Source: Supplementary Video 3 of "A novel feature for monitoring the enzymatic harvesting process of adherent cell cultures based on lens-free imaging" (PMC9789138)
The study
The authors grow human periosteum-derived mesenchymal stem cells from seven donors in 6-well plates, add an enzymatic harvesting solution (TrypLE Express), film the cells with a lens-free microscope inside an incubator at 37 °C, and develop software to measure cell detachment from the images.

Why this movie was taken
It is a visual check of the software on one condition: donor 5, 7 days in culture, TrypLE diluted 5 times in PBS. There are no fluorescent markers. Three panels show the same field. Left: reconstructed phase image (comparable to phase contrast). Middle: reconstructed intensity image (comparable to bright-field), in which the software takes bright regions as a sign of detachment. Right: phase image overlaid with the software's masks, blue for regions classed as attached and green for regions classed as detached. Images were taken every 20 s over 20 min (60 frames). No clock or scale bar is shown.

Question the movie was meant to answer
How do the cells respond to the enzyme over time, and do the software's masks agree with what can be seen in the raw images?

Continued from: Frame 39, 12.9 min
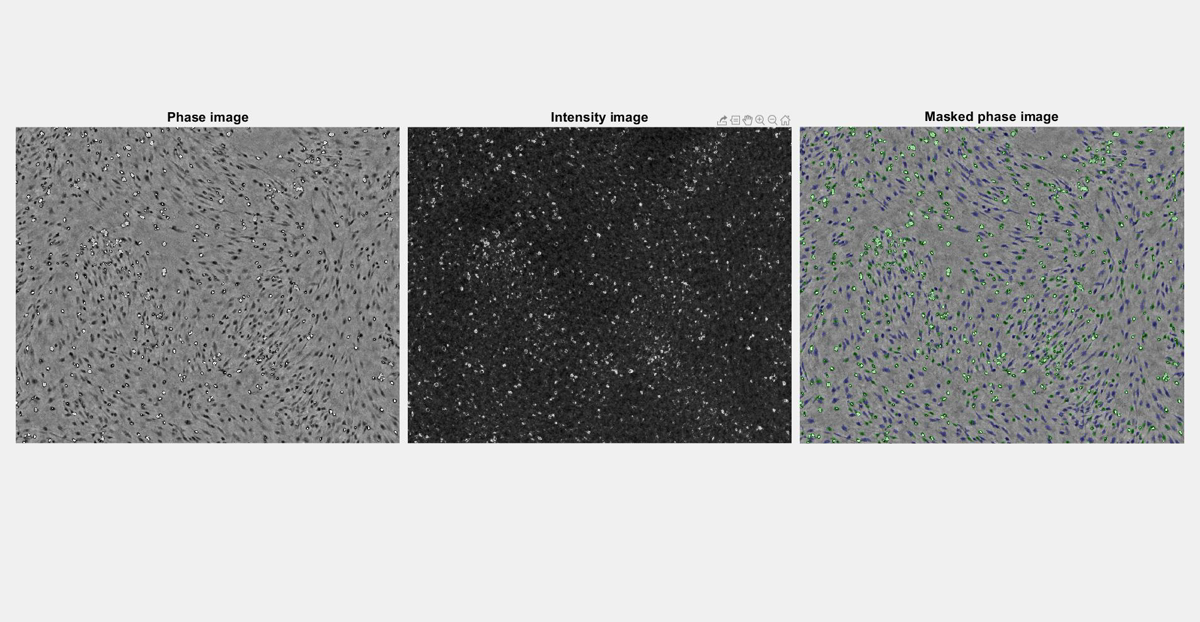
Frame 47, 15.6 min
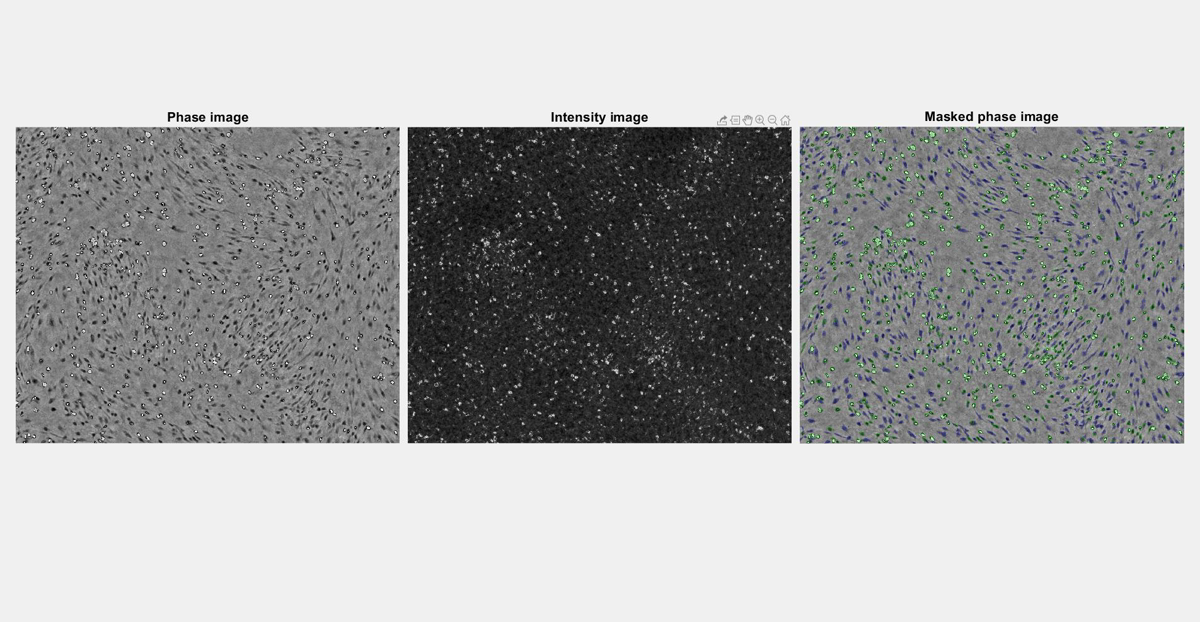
The sheet keeps releasing cells one at a time, but the pace has roughly halved. From 12.9 to 15.6 min the detached share rises from about 40% to 44%, near 1.6 percentage points per minute against 3 before, and about 10% more cells are bright. The gain is spread through the middle and left of the field, including around the loose cluster, while the right side adds little and many aligned cells there and in the upper middle remain elongated.

Slowing is expected as the more easily released cells are used up, leaving those with larger anchor reserves; weakening enzyme could do the same. Persistent spindles need not all be strongly anchored: a cell with weak actomyosin contraction could stay elongated after losing many adhesions, and this movie cannot tell the two apart. In other fibroblasts, inhibiting contraction does delay rounding in trypsin (PMC4157833).

The early patches and recognisable rounded cells still hold their places. The detached mask follows the gradual rounding, but lift-off remains unproven, and gentle agitation would be needed to test it.

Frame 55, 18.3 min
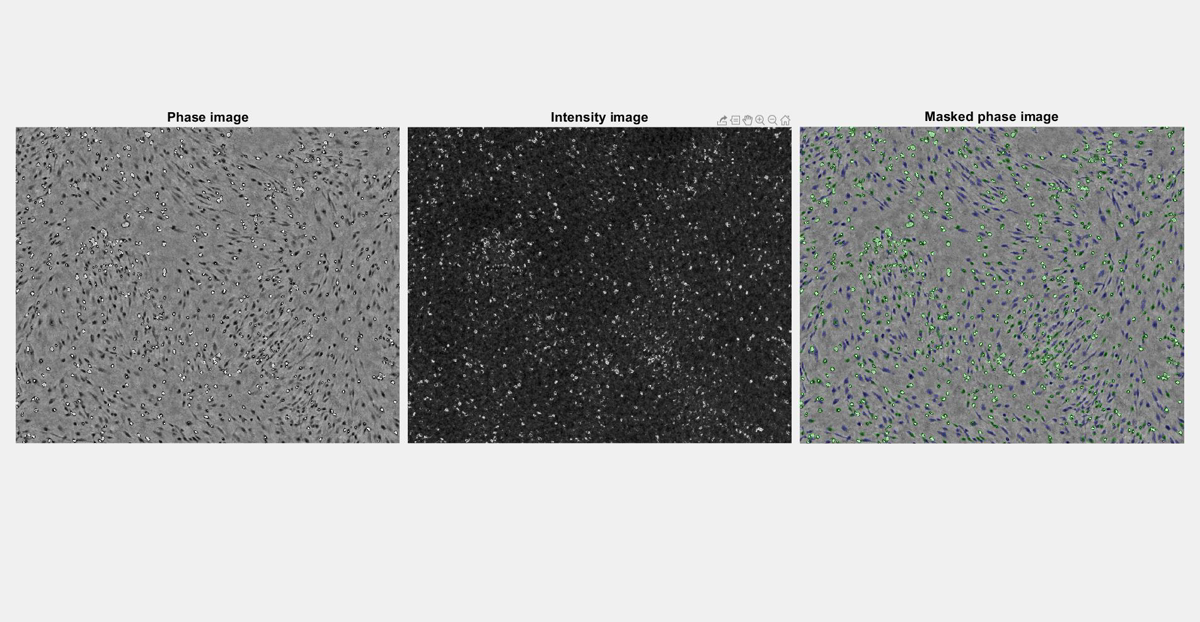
The slow release continues at about the same reduced pace. The detached share rises from about 44% to 49% between 15.6 and 18.3 min, near 1.8 percentage points per minute, a gain well above the frame-to-frame flicker of the mask. It is not confined to the left: the right side, which had lagged, now gains about as much, with many more bright cells at the lower right, so regional differences are narrowing. Resistant areas were therefore probably delayed rather than unable to respond.

A mixed population remains. Rounded cells, including the early left patch and the lower cluster, keep their places, while aligned spindles persist in the upper middle and on the right. These may have more adhesions, less cleavable matrix or too little contraction to round up.

The masks agree broadly with the raw images on rounding. Many short, dark bodies classed as attached may already be weakly held, so attached does not necessarily mean firmly anchored.

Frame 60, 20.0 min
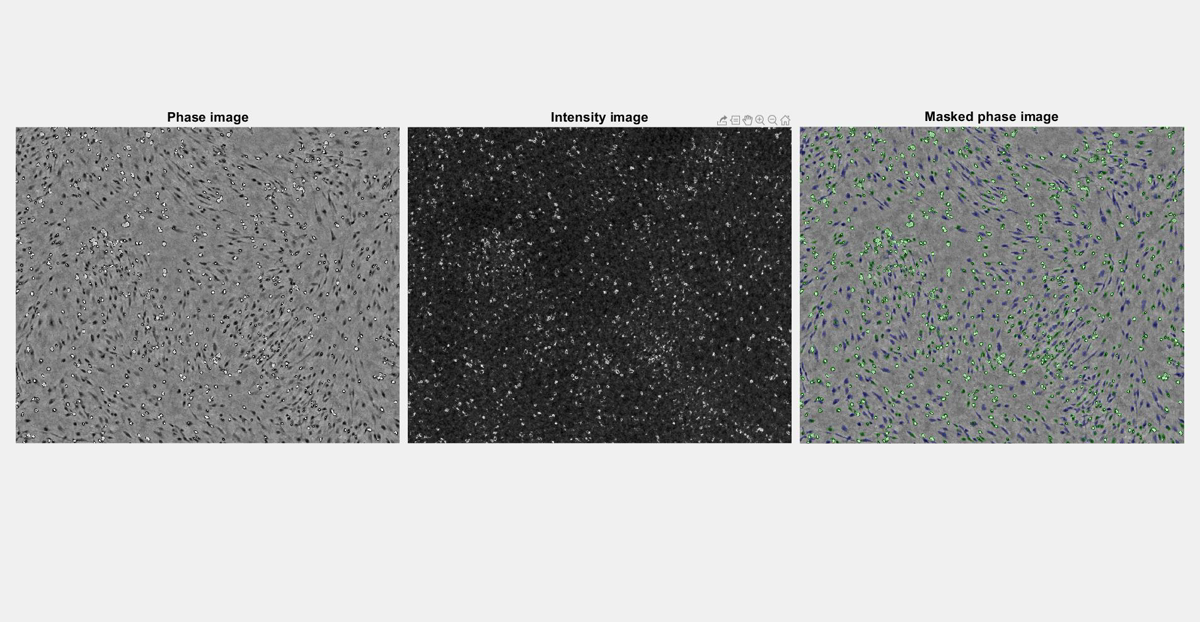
The sheet is still releasing cells in these last 1.7 min, but more slowly. Bright cells increase by about 5% and the detached share edges up from about 49% to 50%, near 1 percentage point per minute, while the mask flickers on individual cells. Release is therefore slowing rather than finished, and the record ends before a plateau can be shown.

After 20 min in dilute protease, the population is split about evenly by marked area. Half has lost enough adhesion for contraction to round it, while spindles persist in most regions, most visibly in the upper middle and on the right. The rapid first wave and the long, slowing tail probably reflect cells with differing anchorage, matrix or contractility, with the most accessible anchors cut first.

The masks agree broadly with the raw images on rounding, apart from the two blank time points and small, dark cells near the threshold. Because rounded cells have not visibly drifted away, the movie demonstrates loss of spreading, but not how many cells would lift off with agitation.

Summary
Mesenchymal stem cells stay spread because integrin anchors, and probably cadherin contacts, resist their actomyosin tension. TrypLE should cut these anchors until contraction wins and the cell rounds up. At 0.0 min the sheet is almost entirely aligned, attached spindles. After about 40 s without much change, bodies darken across the sheet from 1.0 min and scattered cells round by 1.4 min. Between 1.4 and 2.0 min cells are drawn into clumps while gaps widen beside them, and the detached share of marked cell area reaches about 22%. This wave then stalls and slips to about 18% by 5.4 min, mainly through cells in the lower half losing their compact, bright look. From about 6 min a slower phase follows: single cells round one by one, first on the left and later across the field. The share climbs by about 3 percentage points per minute to 40% at 12.9 min, then at roughly half that pace to 49% at 18.3 min and 50% at 20.0 min, still rising slightly. The likely cause is a broad spread in anchorage, matrix or contractility, with the most accessible anchors removed first. Molecular cuts and forces are inferred, not seen.

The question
The movie answers partly. The response is clear: a short lag, a fast wave (1.0–2.0 min) with neighbours pulling together, a stall with a small reversal (2.4–about 6 min), then steady, slowing and incomplete rounding up to 20.0 min. The masks agree broadly with the raw images: over 99% of marked area is classed as attached at 0.0 min, and the detached share and the number of bright cells rise, dip and rise together. This agreement is partly built in, because the software uses brightness to call detachment. It is weaker for small, dark cells near the threshold, where classes flicker, and the masks miss the early retraction of margins. It fails at the blank points (3.7, 4.4 min). The movie cannot show that "detached" cells have left the plastic, because rounded cells stay close to where they rounded.

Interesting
Release has two phases separated by a stall. This could reflect two anchorage classes or an initial contraction that partly relaxes before slow cutting takes over; uneven mixing or a focus change could contribute. Two undiluted wells from other donors in this study show a similar early dip but end near 90–95% detached, so the pause is probably not peculiar to dilution. I am sure of the timing, unsure of the cause. Tracking each cell's length through the stall in refocused images, with controlled mixing, would test it.

Neighbours matter early but not detectably later. From 1.4 to 2.0 min spread cells beside rounded ones are more likely to round, whereas in the slow phase they are not, and the patches blend into a general pattern. Cells may be mechanically coupled until contacts are cut, or early patches may share weak matrix. Blocking cadherins or seeding cells sparsely should weaken the early effect if coupling causes it.

Many spindles remain elongated at 20.0 min. They may be strongly anchored or too weakly contractile to round; in other fibroblasts, inhibiting contraction delays rounding in trypsin (PMC4157833). I cannot choose between these. Gentle, calibrated flow would show which cells still hold, and inhibiting myosin with blebbistatin would show whether cells can lose anchorage without rounding.

